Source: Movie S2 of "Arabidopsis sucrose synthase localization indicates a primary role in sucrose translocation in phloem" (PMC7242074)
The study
The authors fuse each of the six Arabidopsis SuSy isoforms to yellow fluorescent protein (YFP) under its own native promoter and use live-cell spinning disk confocal imaging to find which tissues, cells and parts of cells contain each one. SuSy is an enzyme that reversibly converts sucrose to fructose and UDP-glucose.

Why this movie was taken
It follows one isoform, SuSy5, over time in living tissue. The plant is wild-type Col-0 carrying SuSy5pro::SuSy5::YFP (C-terminal YFP). The view is a longitudinal section of a leaf petiole, showing sieve elements, the conducting cells of the phloem. Yellow is SuSy5-YFP fluorescence; there is no other marker. Single panel; white arrowheads were added by the authors to mark YFP signal. One frame every 5 s for 1 min 35 s (20 frames); the printed clock reads minutes:seconds. Scale bar 10 µm.

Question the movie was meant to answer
Where in the sieve element is the SuSy5-YFP signal, and how does it behave over time?

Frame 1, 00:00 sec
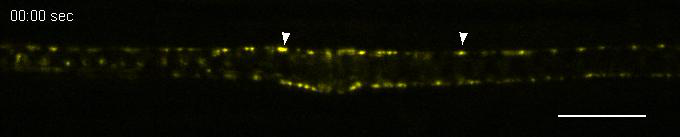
A sieve element carries phloem sap. As it matures it loses its nucleus, vacuole and most ribosomes, leaving an open lumen lined by plasma membrane, a thin layer of peripheral cytoplasm and anchored ER, mitochondria and plastids. Companion cells supply it through plasmodesmata, and pressure drives sucrose-rich sap along the file through sieve plates. In other work SuSy5 and SuSy6 have been associated with callose deposition in the phloem (PMC3883288); UDP-glucose is the substrate for callose. SuSy5-YFP, driven by its own promoter, now tests whether the enzyme travels with the sap, moves within the peripheral cytoplasm or stays anchored there.

At time zero the sieve element holds most of its SuSy5 at the periphery. Discrete puncta and short patches line both lateral walls of a tube about 3–3.5 µm across that widens to about 4.5 µm at a local bulge, while the lumen is dim along most of its length; freely dissolved enzyme would fill it more evenly. Toward one end puncta also lie between the walls, probably because the optical plane grazes the parietal layer there. The bulge could mark a sieve plate, but no strong SuSy5 crossband confirms it. The puncta could be enzyme clusters, organelle- or ER-associated protein, or cytoplasmic pockets, and without a membrane marker this frame cannot separate them. One frame also cannot show whether they move.

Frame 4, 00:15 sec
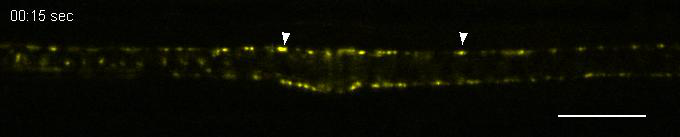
The sieve element holds its SuSy5 puncta in place through these 15 s. Both arrowed puncta, the patches along each wall and the bulge keep their positions and spacing, and small brightness changes are no more than frame-to-frame flicker.

Phloem sap in other measurements moves at tens to hundreds of micrometres per second, so puncta carried by it would have left the view between frames. Streaming organelles in ordinary plant cells would also have moved several micrometres. The visible SuSy5 is therefore probably tethered in the parietal layer, to plasma membrane, ER or anchored organelles. The puncta between the walls are equally still, which supports the earlier reading that they lie in parietal cytoplasm rather than floating in the lumen.

Flow is not labelled here and may be slow or stopped, though free small particles should still jitter. Steady puncta could also exchange molecules with a dim soluble pool, which only photobleaching recovery would reveal.

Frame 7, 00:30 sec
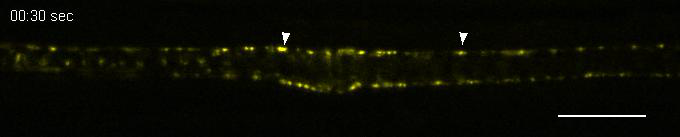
The sieve element still keeps its SuSy5 fixed along the periphery at 30 s. Both arrowed puncta, the rows along each wall and the puncta between the walls hold their places to within a few tenths of a micrometre. None merges, splits or enters the lumen, and small brightness changes stay within flicker.

The longer interval tightens the case for tethering. A free particle of about 100 nm in sap should diffuse several micrometres in 5 s even without flow, so stopped transport alone would not explain this stillness. Clusters sliding freely in a fluid membrane would probably also have drifted visibly by now. SuSy5 is therefore more likely held by something itself immobile, such as parietal ER, anchored organelles or wall-attached plasma membrane. In other work, sieve-element organelles are clamped to the periphery, which would resist being swept away by the sap, but this movie cannot say which anchor applies.

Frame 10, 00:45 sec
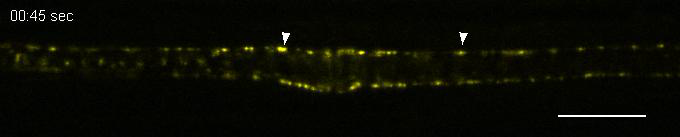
The sieve element did not visibly rearrange its SuSy5 between 30 and 45 s. Both arrowed puncta and the pattern along each wall persist, and beside the bulge a compact punctum stays distinct from the longer, more diffuse patch next to it. Changes in texture within that patch come and go, so they do not show enzyme moving along it.

Neighbouring deposits therefore keep their own size and shape as well as their place, as expected if SuSy5 occupies separate, stable sites rather than a freely mixing layer at the periphery. These sites could be anchored organelles, ER domains or enzyme assemblies at the membrane. The faint haze in the lumen also persists, and could be a small soluble pool or out-of-focus parietal signal. Stable puncta say nothing about whether the enzyme is active.

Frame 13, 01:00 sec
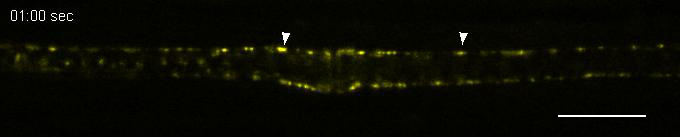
The sieve element keeps its SuSy5 arrangement from 45 to 60 s, with both arrowed puncta and the deposits along each wall still in place, but the puncta have begun to dim together and are now about a tenth fainter than at the start. The dim lumen does not brighten as they fade, so photobleaching explains this better than release of enzyme into the sap.

At the end where puncta lie between the walls, an elongated deposit about 1 µm long also keeps its orientation across the tube. A rod held loosely at one point would probably swivel, so this one is more likely attached along its length or embedded in parietal cytoplasm. It could be an anchored organelle, an ER domain or a cluster of unresolved puncta.

At the bulge, faint paired SuSy5 bands about 1.3 µm apart cross the lumen, and they persist through this interval. They modestly strengthen the sieve-plate reading, since enzyme lining both faces of a plate could look like this, but without a callose or wall stain they could also be out-of-focus parietal signal. If this is a plate, SuSy5 in this view is not concentrated there: the lateral deposits are much brighter.

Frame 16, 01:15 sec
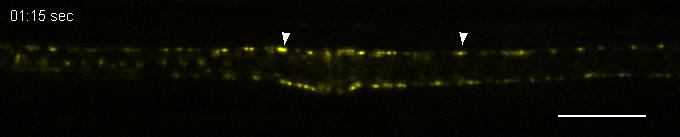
The sieve element still holds its SuSy5 in place from 60 to 75 s. Both arrowed puncta, the wall deposits and the puncta between the walls keep their positions, and the elongated deposit stays across the tube. That deposit looks slightly beaded at 75 s, but the change is within flicker, so it does not show the deposit splitting. The shared dimming continues, with the puncta now about 15% fainter than at the start and none brightening at a neighbour's expense.

The longer record now also argues against slow directed transport. Actin-based streaming runs at micrometres per second in other plant cells and was already excluded. Cellulose synthase complexes, which SuSy has been proposed to supply with UDP-glucose, glide in the plasma membrane of Arabidopsis hypocotyl cells at about 0.2–0.3 µm per minute (PMC5678151). Puncta riding them would have shifted by roughly 0.2–0.4 µm since the start, whereas nearly all SuSy5 sites here stay within 0.1 µm of where they began. These sites therefore do not ride gliding complexes along the tube or across the puncta-filled end. For puncta on the lateral walls, movement around the tube would be partly along the line of sight and is less well tested. Other work also found normal cellulose content in mutants lacking all six SuSy isoforms (PMC9322421).

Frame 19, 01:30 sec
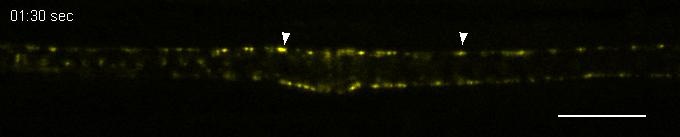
The sieve element ends this interval with its SuSy5 arrangement unchanged. Both arrowed puncta, the wall deposits and the puncta between the walls stay in place, and no new punctum appears or is lost. The elongated deposit that looked beaded at 75 s is continuous again by 80 s, so it did not split. The puncta have together lost nearly a fifth of their starting brightness, still without any gain in the lumen, as expected for bleaching of enzyme that stays where it is.

Mature sieve elements lack most ribosomes, so this SuSy5 was probably made before maturation or supplied by companion cells. No delivery of a new punctum is seen within 90 s, although single molecules could still come and go at each site unseen. A freely soluble SuSy tetramer should diffuse across this lumen in about a second, so staying at the periphery probably needs binding or assembly there. In other work SuSy5 was recovered in the insoluble protein fraction of roots and stems, unlike SuSy1 to SuSy4 (PMC3883288), which fits an enzyme held to a structure. Held like this, it could meet passing sucrose without being exported in the sap. Aggregation promoted by the YFP tag remains possible, and this movie cannot exclude it.

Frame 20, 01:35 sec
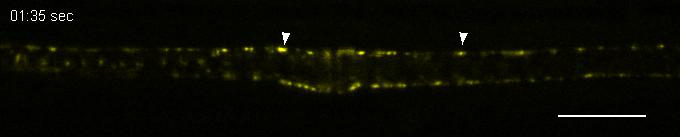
The sieve element ends the movie with its SuSy5 where it began: both arrowed puncta, the deposits along each wall and the puncta between the walls stay in place over these last 5 s. For the 95 s recorded, then, the visible enzyme sits mainly at the periphery in stationary puncta and short patches, nearly all of them within 0.1 µm of their first position, and none is seen leaving with the sap. They are about a fifth dimmer than at the start, most simply through photobleaching, since the loss is shared along both walls and the lumen gains nothing.

At the bulge, SuSy5 remains softer and more diffuse between compact lateral puncta, with only faint bands crossing the lumen. If a sieve plate lies there, the view spans the ends of two sieve elements, and their SuSy5 is not concentrated at the plate. This neither supports nor rules out a role in callose synthesis, which could need little enzyme or draw on it only after wounding.

Fixed sites could still exchange molecules quickly. Membrane or organelle markers and photobleaching recovery would identify the anchor and test exchange.

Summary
Sieve elements carry sucrose-rich sap under pressure through an open lumen lined by a thin parietal layer of cytoplasm, ER and anchored organelles. SuSy5, which reversibly splits sucrose, could in principle travel with the sap or be held at the edge. At 00:00 this tube, about 3–3.5 µm across and 4.5 µm at a bulge, holds most of its visible SuSy5-YFP in discrete puncta and short patches along both lateral walls, beside a dim lumen. From 00:15 to 01:15 the arrowed puncta, the wall deposits and the puncta lying between the walls keep their places. From about 00:30 they dim together, reaching about a fifth below their starting brightness by 01:35, with no gain in the lumen, so photobleaching is more likely than release. By 01:35 the arrangement is that of 00:00, with no punctum seen leaving, arriving, merging or splitting. Free particles would have diffused or flowed away between frames, so these sites are probably tethered to parietal ER, anchored organelles or plasma membrane. In other work SuSy5 was found in the insoluble protein fraction (PMC3883288), which fits. Sap flow was not measured, and stationary sites could still exchange molecules with a dim soluble pool.

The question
The movie answers this largely. It shows clearly that SuSy5-YFP lies mainly at the sieve-element periphery in stationary puncta and patches: 00:00 gives the distribution, and 00:00, 00:30, 01:00 and 01:35 show the same deposits in the same places, including both arrowed puncta. Nearly all sites stay within 0.1 µm of their starting positions over 95 s, which excludes flow, streaming and even gliding along the tube at cellulose-synthase speeds. By contrast, in the study's other movie, SuSy4-YFP streams in companion-cell cytoplasm over the same time. This movie does not show which structure holds SuSy5, because plasma membrane, ER and organelles are unmarked. It also cannot exclude a faint soluble pool, molecular exchange within puncta or slower relocation. The sieve-element identity comes from the background, not from a marker here.

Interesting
First, faint paired bands about 1.3 µm apart cross the lumen at the bulge and are present throughout. They could be SuSy5 on both faces of a sieve plate, less abundant than at the lateral walls. Confidence is low to moderate; aniline blue staining for callose would test it, and wounding would show whether SuSy5 gathers there.

Second, deposits are more crowded and brighter along both walls at the bulge, at about 7–9 per 10 µm of wall, than farther along the tube beyond it, at about 4–6 per 10 µm. SuSy5 might favour sites near the plate or a companion-cell contact. Confidence is low, since a tilted optical plane could mimic this; three-dimensional stacks with companion-cell and plasmodesmal markers would help.

Third, puncta fill the width of the tube on one side of the bulge but are scarce in the lumen on the other, and one elongated deposit there stays oriented across the tube. Grazing of the parietal layer is likely, but neighbouring sieve elements might differ in organelles or maturity. Confidence is low; z-stacks with ER, mitochondrial and plastid markers would distinguish these.

